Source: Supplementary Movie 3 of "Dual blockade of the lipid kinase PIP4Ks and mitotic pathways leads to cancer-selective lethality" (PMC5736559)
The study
The authors work with a small molecule, a131, found in a compound screen. They compare its effects on two matched lines of human BJ foreskin fibroblasts: "normal" cells, immortalised with hTert only, and cells fully transformed with several changes including an activated H-Ras.

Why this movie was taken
It is one of four time-lapse films of mitosis (normal or transformed cells, each with DMSO or a131). This one shows normal BJ cells given DMSO, the solvent, without a131, so it is a control. Green is most likely GFP-histone H2B, which marks chromatin; the paper describes BJ cells stably expressing it but does not name the marker for this film. Single panel, live imaging at 37 °C. The printed clock (hours:minutes:seconds) runs from about 2:00 to 9:15 over 30 frames, so about 15 min apart; whether its zero is the moment DMSO was added is not stated. Scale bar 10 µm.

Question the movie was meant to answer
How do the nuclei and chromosomes of normal BJ cells behave over several hours, including during any divisions, without the compound?

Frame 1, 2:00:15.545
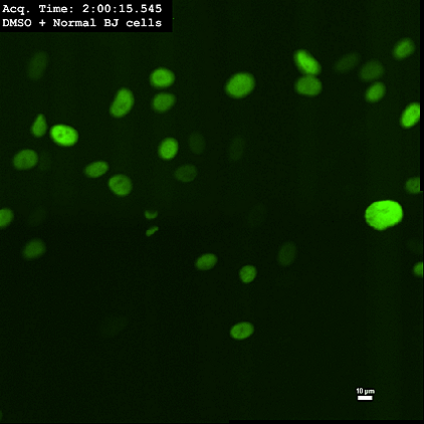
These are hTert-immortalised human fibroblasts, flat cells that cycle without a transforming oncogene. The nuclear label, most likely GFP-histone H2B, is built into nucleosomes, so it reports where the DNA is and how tightly it is packed; cell bodies and spindles are unseen. In a normal division, chromatin condenses, the spindle lines up the chromosomes, the checkpoint waits until every kinetochore is attached, and then separase cuts cohesin so that sister chromatids part and two nuclei re-form. With solvent only, this film sets the baseline for how readily and how accurately these cells do that, against which a131 can be judged.

Most cells are now in interphase, with smooth oval nuclei roughly 15–20 µm long, and dark spots in some that are probably nucleoli, which hold little chromatin. Brightness differs widely between nuclei, more likely from uneven reporter expression or focus than from DNA content. One very bright nucleus, about 26 µm across, may be polyploid, though a single frame cannot show that. One cell is finishing mitosis: two small, compact chromatin masses, one of them curved, lie about 12 µm apart with no visible bridge or laggard, which fits late anaphase or telophase. Its chromosomes have therefore probably already segregated, before this film begins.

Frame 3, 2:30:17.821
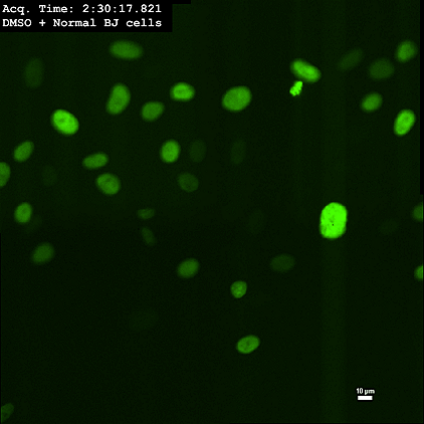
One normal cell has entered mitosis. The lower of two touching nuclei was smooth at 2:00, its chromatin was coarsely threaded by 2:15, and it is now a bright, jagged clump about 12 µm long. This order fits prophase followed by prometaphase or early metaphase. In other cells, CDK1–cyclin B and condensin drive this compaction, and nuclear envelope breakdown lets spindle microtubules capture kinetochores; the envelope and spindle are unlabelled here. The ragged outline suggests that alignment is unfinished, although a tilted plate could look similar. The signal brightens probably because the same histones now occupy less volume.

The earlier dividing cell's two chromatin masses have moved from about 11 to 16 µm apart, and have enlarged and dimmed without re-joining. This supports telophase, with chromatin decondensing as daughter nuclei re-form.

The very large nucleus shifts about 36 µm and turns but stays whole, so its cell is probably migrating rather than dividing.

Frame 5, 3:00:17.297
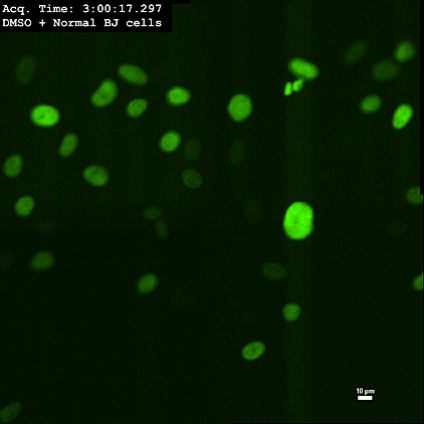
The cell that was in prometaphase or metaphase at 2:30 has now passed its checkpoint and divided its chromosomes. By 2:45 its single clump has become two compact rods about 10 µm apart, with no visible bridge or lagging chromosome, so anaphase began within those 15 minutes. In other cells, attachment of the last kinetochores frees APC/C-Cdc20, which triggers securin and cyclin B destruction, and separase then cuts cohesin. Threaded chromatin to separated sisters took only about 30 minutes, an unhindered baseline for a131.

By 3:00 the two masses are thicker and less sharply packed, as expected in telophase. They have closed to about 7 µm but remain distinct, probably because the spindle has disassembled and the daughters are respreading, rather than because segregation failed. Cytokinesis cannot be judged without a membrane marker.

The earlier daughter pair also draws closer, from about 15 to 13 µm, and stays two. Several interphase nuclei travel 25–40 µm in different directions, consistent with fibroblast migration rather than stage drift.

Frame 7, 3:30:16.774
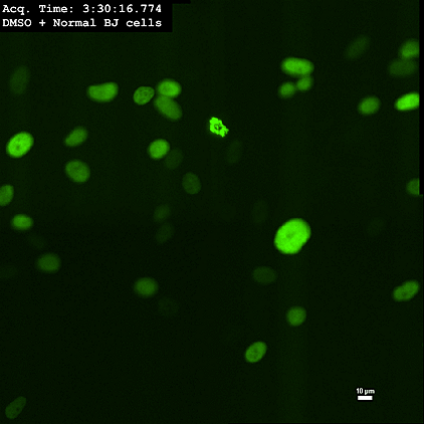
A second normal cell has entered mitosis, so solvent-treated cells are still passing from G2 into M phase. Its nucleus, about 18 µm across, was intact and only slightly grainier at 3:15; by 3:30 its chromatin is a bright, jagged ring about 15 µm long with a dim centre. Compaction and, by inference, envelope breakdown therefore came within about 15 minutes. In other cells, early prometaphase chromosomes form a rosette in which kinetochores attach to the sides of spindle microtubules before congressing (PMC5832872). That is my preferred reading, though a metaphase plate seen along the spindle axis could look similar.

A very weakly labelled nucleus also contracts, from about 20 to 16 µm across between 3:15 and 3:30, and turns granular with a sharper outline. Prophase is possible, though a change of focus could contribute.

The pair that divided by 2:45 has become two smooth, rounded, dimmer nuclei, showing chromatin decondensation and probably envelope reassembly. They have parted from about 7 to 12 µm, so respreading explains this separation better than the earlier approach. The older pair has also enlarged and stays two. So far, both daughter pairs show no obvious micronuclei or re-fusion.

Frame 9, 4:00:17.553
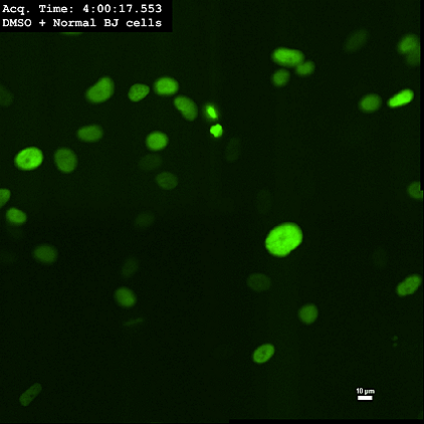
The second mitotic cell has satisfied its checkpoint and separated its sister chromatids. Its 3:30 ring had closed into a compact mass about 12 µm across by 3:45, with short projections that are probably chromosome arms. This filling-in favours the prometaphase-ring reading, with chromosomes then congressing. By 4:00 two dense masses lie about 13 µm apart with no visible bridge or laggard, so anaphase began after 3:45; one is blurred, probably because the daughters sit at different heights. Intact nucleus to separated sisters took about 45 minutes at most.

The weakly labelled cell is probably a third mitosis: its granular nucleus of 3:30 is a bent bar by 3:45 with a small separate chromatin body about 7 µm to one side, carrying roughly one-seventh of the bar's signal. By 4:00 the bar is straight, about 14 µm long, and the body is gone. This fits a few chromosomes lying off an edge-on plate, perhaps near a spindle pole, and then joining it; in other cells such polar chromosomes can align late (PMC9101661). Movement out of focus could also hide them.

The daughters born by 2:45 move apart from about 12 to 18 µm, and the oldest pair from about 14 to 35 µm, consistent with independent migration.

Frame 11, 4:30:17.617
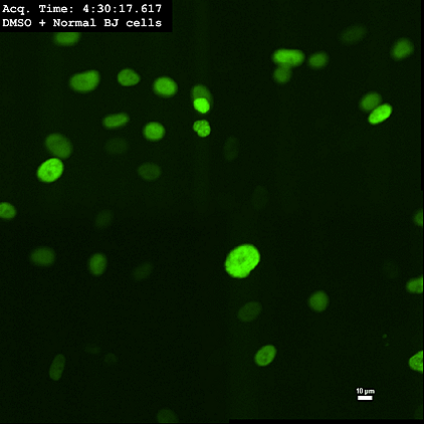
The second dividing cell is rebuilding its two nuclei, while the doubtful third mitosis now shows itself to be real. The weakly labelled bar present at 4:00 has become two small faint masses about 15 µm apart by 4:15, separated roughly across its long axis. This supports an edge-on metaphase plate entering anaphase after 4:00 and makes a folded or dying nucleus unlikely. A matching faint pair, probably the same daughters, is about 28 µm away by 4:30, softer and still separate; their weak label could hide a small laggard.

In the second cell's daughters, chromatin expands and dims. The lower nucleus widens from about 9 to 12 µm and turns lobed and grainy, probably as chromosome groups decondense unevenly inside a re-forming envelope. Its sister overlaps an interphase nucleus, more likely at another height than fusing with it.

The daughters born by 2:45 part from about 18 to 26 µm, each a single smooth nucleus, while the very large nucleus migrates about 32 µm without dividing.

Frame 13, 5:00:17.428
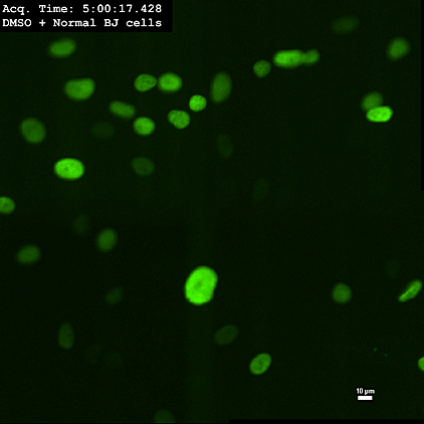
The second dividing cell is completing mitotic exit. Its lower daughter, still deeply lobed at 4:45, becomes a smoother nucleus about 15 by 12 µm by 5:00, while its sister rounds up, dims and stays about 11 µm across. In other cells, loss of CDK1 activity lets phosphatases drive decondensation and envelope reassembly; here, the smoothing suggests that grouped chromosomes are merging within one nucleus, not leaving micronuclei. The interphase nucleus over the sister slides clear and intact, so they overlapped rather than fused. The weakly labelled daughters are fainter and broader but still two, fitting the same process.

The pair born by 2:45 parts from about 26 to 35 µm, consistent with independent migration. The very large nucleus travels about 33 µm undivided.

At the field's edge, a partly visible broad nucleus becomes a narrow, streaked bar about 20 by 6 µm. It is longer than the earlier plates and little brighter than interphase chromatin, so it is probably a folded or edge-on nucleus, though early mitosis remains possible.

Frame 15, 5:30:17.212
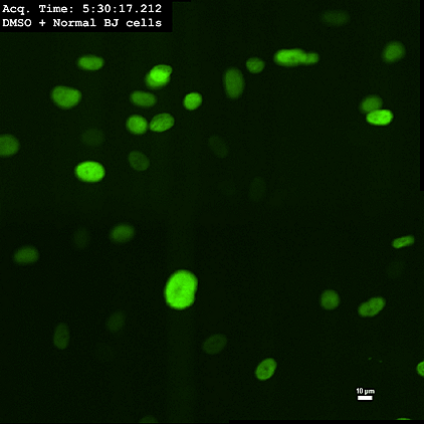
No new mitosis is clear in this interval; the normal cells are mainly finishing exit, migrating and passing over one another. The doubtful bar at the field's edge widens to a speckled oval by 5:15 and stays about 18 by 11 µm at 5:30, without condensing or splitting. Early mitosis is therefore unlikely: this was probably an interphase nucleus squeezed, folded or turned on edge, then relaxing as its cell moved. Another narrow nucleus, about 15 by 7 µm, enters nearby and could be similar; a metaphase plate is not excluded.

The second division's daughters separate from about 17 to 26 µm, the formerly lobed one now a smooth oval, consistent with a re-formed nucleus and respreading.

Two neighbouring nuclei slide together until they largely overlap. Only the shared area brightens, so they are probably stacked with summed signals rather than condensing or fusing. The very large nucleus moves about 14 µm, still undivided.

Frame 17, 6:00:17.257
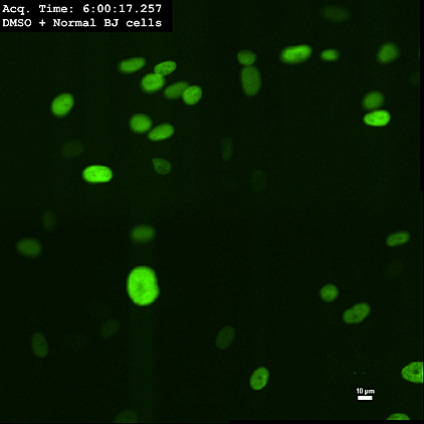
No nucleus goes through a clear mitosis; interphase cells continue to crawl over one another. The two nuclei that largely overlapped at 5:30 slide apart by 5:45 and lie side by side at 6:00, each intact and without the summed brightness. This confirms stacking rather than condensation or fusion. A large and a small nucleus that overlapped end to end also separate, to about 22 µm between centres. The small one traces back to a daughter of the 2:45 division that had passed under its neighbour, so this is migration after mitosis and not a new anaphase.

The narrow nucleus left open as a possible plate widens from about 7 to 9 µm, shows internal texture and does not split, so metaphase is now unlikely. A weakly labelled nucleus becomes pointed at one end, probably drawn out by cytoskeletal tension.

At the field's edge, a nucleus coming further into view has coarse, patchy chromatin. It has been partly visible with similar texture since 4:30, far longer than the condensation seen in the dividing cells, so interphase heterochromatin around nucleoli is more likely than early prophase. The very large nucleus travels about 25 µm, undivided.

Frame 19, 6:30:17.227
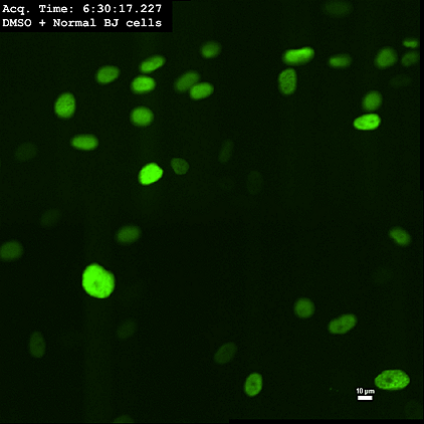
Another normal cell has probably just segregated its chromosomes at the field's edge. At 6:15 two very bright, compact chromatin masses come partly into view about 15 µm apart, and by 6:30 one is a bar about 10 by 5 µm and the other a dimmer, softer oval with a similar total signal. Equal chromatin content, compact form and dimming together fit late anaphase passing into telophase, with one sister decondensing sooner. Its earlier mitosis lay outside the field, and part of each mass was still cut off at 6:15.

A second nucleus shrinks from about 20 by 13 to 18 by 12 µm between 6:15 and 6:30, brightens and turns finely granular, which may be early prophase.

The patchy edge nucleus, now wholly visible and about 24 by 14 µm, stays speckled around a dark, probably nucleolar, spot and has not compacted, favouring interphase heterochromatin.

A brightly labelled nucleus travels about 34 µm between 6:15 and 6:30 and becomes shorter and angular, probably deformed or tilted, though early condensation would look similar.

The once-lobed daughter of the second division leaves the nucleus it touched, from about 16 to 45 µm between centres. The very large nucleus moves about 31 µm, notched but undivided.

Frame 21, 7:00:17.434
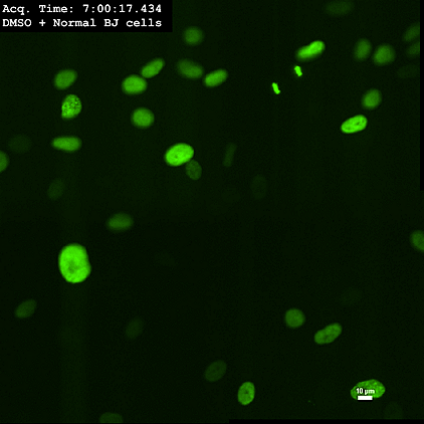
Another normal cell has gone from an intact nucleus to separated sister chromatids in about 30 minutes, again with no sign of a prolonged checkpoint delay. Its nucleus, about 18 by 12 µm and finely textured at 6:30, was probably already in prophase. By 6:45 it is a jagged bar about 12 µm long, fitting late prometaphase or metaphase with some chromosomes or arms still off the plate. By 7:00 two dense rods lie about 20 µm apart, roughly parallel, with no visible bridge or laggard. This wide gap between still-compact masses fits late anaphase, when, in other cells, antiparallel microtubule sliding and cortical pulling lengthen the spindle.

The pair at the field's edge becomes two dim, smooth ovals of similar brightness by 6:45 to 7:00, which supports telophase sisters rebuilding nuclei rather than unrelated neighbours.

The bright angular nucleus relaxes into a smooth oval with dark, probably nucleolar, spots, so it was deformed rather than condensing. Another nucleus becomes coarsely speckled and flattened on one side, possibly early prophase. The patchy edge nucleus still has not compacted, favouring interphase.

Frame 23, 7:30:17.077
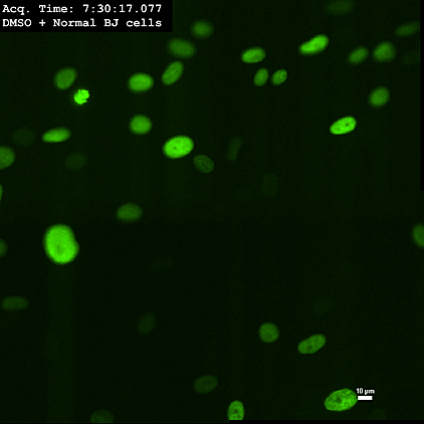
A fifth normal cell has entered mitosis. The coarsely speckled nucleus suspected of prophase at 7:00 becomes a tangle of bright threads about 13 µm across by 7:15, then a tighter, jagged clump about 10 µm across by 7:30. This order confirms prophase and fits prometaphase with chromosomes congressing, probably pulled together by kinetochore microtubules and chromosome-arm motors. Its notched outline suggests unfinished alignment, although a tilted plate is possible; sisters have not visibly parted, so the checkpoint is probably still holding anaphase.

The sisters separated by 7:00 are leaving mitosis quickly: compact rods become uneven, dimmer masses by 7:15, then two smooth ovals about 11 by 8 µm by 7:30, with no obvious micronucleus. They draw closer from about 19 to 13 µm, as earlier pairs did, probably as the elongated spindle comes apart and the daughters respread.

The patchy edge nucleus keeps its texture without compacting, strengthening the interphase reading. The very large nucleus migrates about 16 µm, undivided.

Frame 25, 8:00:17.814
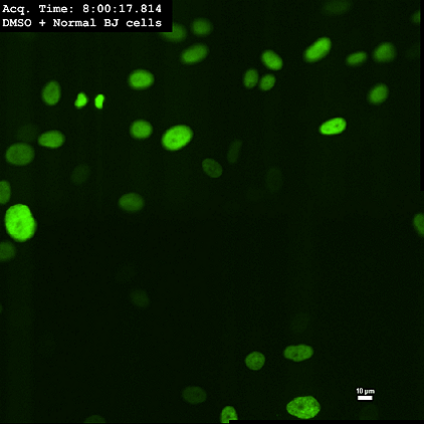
The fifth dividing cell has satisfied its checkpoint and separated its sister chromatids. The jagged clump of 7:30 is two dense masses about 15 µm apart by 7:45, so anaphase began within those 15 minutes; threads to separated sisters took no more than about 30, matching the earlier divisions. One mass is blurred at 7:45, probably lying at another height, but by 8:00 both are in focus with no visible bridge or laggard. They are now thicker and about 13 µm apart, which fits early telophase, though some of the approach could be tilt.

The daughters separated by 7:00 touch at 7:45, then part again to about 12 µm as two smooth, slightly larger nuclei, so contact did not mean fusion.

The patchy nucleus is dented at 7:45 and oval again by 8:00, still textured and uncondensed, probably an interphase nucleus bent as its cell moved about 27 µm. The very large nucleus travels about 33 µm, undivided.

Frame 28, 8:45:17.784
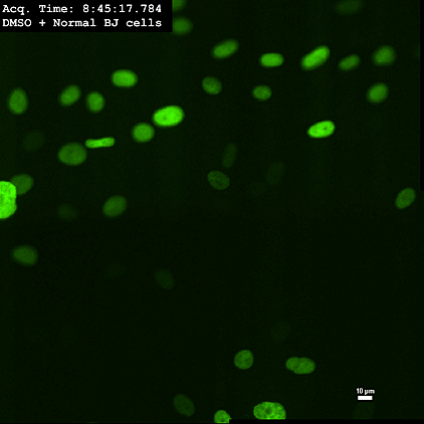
The fifth dividing cell is completing mitotic exit, as its daughters rebuild interphase nuclei and respread. Its dense masses become smooth, dimmer ovals by 8:30 and enlarge to about 13 by 11 µm or more by 8:45, while parting from about 13 to 18 µm with no visible bridge or micronucleus. The pair separated by 7:00 moves from about 12 to 37 µm apart, consistent with independent migration by reattached cells.

A nucleus about 17 µm long at 8:30 becomes a bar about 20 by 6 µm by 8:45, pinched midway. It traces back to the once-lobed daughter of the second division, whose sisters separated by 4:00. Less than five hours leaves little time for G1, S and G2, since S phase alone takes many hours in cultured human cells. It also brightens only moderately and keeps a smooth outline, so it is probably turned on edge, folded or squeezed as its cell passes a neighbour, and not in metaphase.

The patchy nucleus travels about 22 µm, still uncondensed. An oval nucleus near it, the same one that was a streaked bar at 5:00, looks two-lobed, probably creased rather than dividing. The very large nucleus is migrating out of view, undivided.

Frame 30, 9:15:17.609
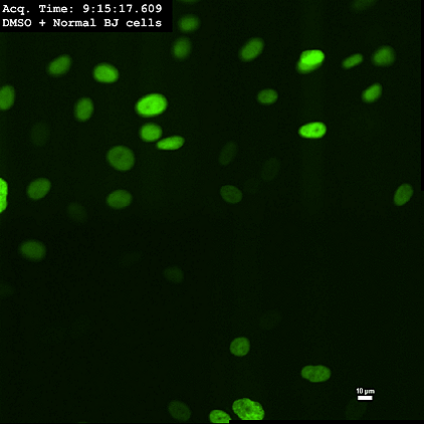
The normal cells end the film mostly in interphase, with the last daughters re-forming and respreading. The fifth division's pair parts from about 18 to 36 µm, as smooth nuclei about 15 µm long. The pair separated by 7:00, if tracked correctly, moves from about 37 to 70 µm apart. The pinched bar widens from about 6 to 9 µm without splitting while its cell crawls past a neighbour, which rules against metaphase and supports a squeezed or tilted interphase nucleus.

One nucleus shows clearer grain at 9:00, then slides over a neighbour. Their shared area brightens while their combined signal stays the same, so the light is summing rather than the chromatin condensing. This nucleus traces back to the other daughter of the second division, so prophase only five hours after its birth is unlikely and a focus change more probable. The two-lobed nucleus stays whole, favouring a crease. The patchy nucleus has a bumpier outline but remains uncompacted, more like interphase than prophase.

Across the film, five cells separated their sister chromatids within view, the better-timed ones within about 45 minutes, and a sixth pair at 6:15 was probably just separated. None showed a visible bridge or obvious micronucleus. Solvent-treated normal cells thus keep entering and leaving mitosis promptly, the baseline for a131.

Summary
Normal fibroblasts alternate between interphase, when decondensed chromatin fills a smooth oval nucleus, and mitosis, when chromosomes compact, align and part. In other cells, CDK1 and condensin drive compaction, and the spindle checkpoint delays separase until kinetochores attach. Here the chromatin label, probably GFP-H2B, shows the outcome but not the spindle, envelope or cell membrane.

One cell had already segregated its chromosomes at 2:00. Five more separated sister chromatids within view, by 2:45, 4:00, 4:15 (weakly labelled), 7:00 and 7:45, and a pair entering at the field's edge at 6:15 was probably a further division. In the best-followed cells, grainy or threaded chromatin became separated sisters within roughly 30–45 minutes, so no long checkpoint arrest occurred. The clearest order is prometaphase ring (3:30), compact mass (3:45) and separated masses (4:00). The weakly labelled cell had a small chromatin body off its plate at 3:45, gone by 4:00.

Daughter chromatin then dimmed and expanded, in most cells into smooth nuclei within about 30–60 minutes, and daughters usually moved apart; one second-division daughter stayed lobed longer before smoothing. Most other cells stayed in interphase, crawling and overlapping. Several suspected mitoses proved to be deformed or stacked nuclei, two of them daughters of the 4:00 division seen about five hours later.

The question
Without the compound, most normal BJ cells keep intact, mobile interphase nuclei, while some enter mitosis, condense, align and separate their chromosomes promptly, and rebuild two nuclei. No visible bridge, obvious micronucleus or daughter re-fusion followed the five divisions. The movie answers this clearly for overall nuclear behaviour and partly for mitotic timing and accuracy. The best evidence is 2:15–3:30, 3:15–5:00, 6:30–7:30 and 7:00–9:15. Fifteen-minute sampling limits timing and could miss brief laggards, weak labelling or focus could hide small ones, and five divisions are few. Cytokinesis is unseen. The film cannot show a131's effect, or whether DMSO itself changes anything.

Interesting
1. One very large, bright nucleus (about 26 µm long) migrates for over seven hours without dividing and is leaving the field at 9:15. Its projected area is about three times, and its total signal about seven times, that of a typical nucleus here. Its cell may be polyploid, in G2 or arrested. Undivided is near certain; polyploid is only moderately likely, because reporter level also sets brightness. Measuring DNA content, chromosome number and p21, with longer tracking, would test this.

2. Sister nuclei often draw together before parting, for example from about 20 to 9 µm between 7:00 and 7:45. Spindle disassembly and respreading could cause this, but tilt could contribute. The approach is fairly certain, its cause is not. Three-dimensional imaging every minute with tubulin and membrane markers would separate these.

3. One large nucleus keeps coarse, patchy chromatin from 4:30, when it is only partly in view, and has a bumpy outline at 9:15, without completing condensation. Nearly five hours is too long for the prophase seen in the dividing cells. It could reflect heterochromatin of an arrested or senescent cell, a weakened lamina, or simply better focus there. The persistent texture is clear; each explanation is speculative. Staining for phospho-histone H3, H3K9me3 and lamins, with longer filming, would discriminate.

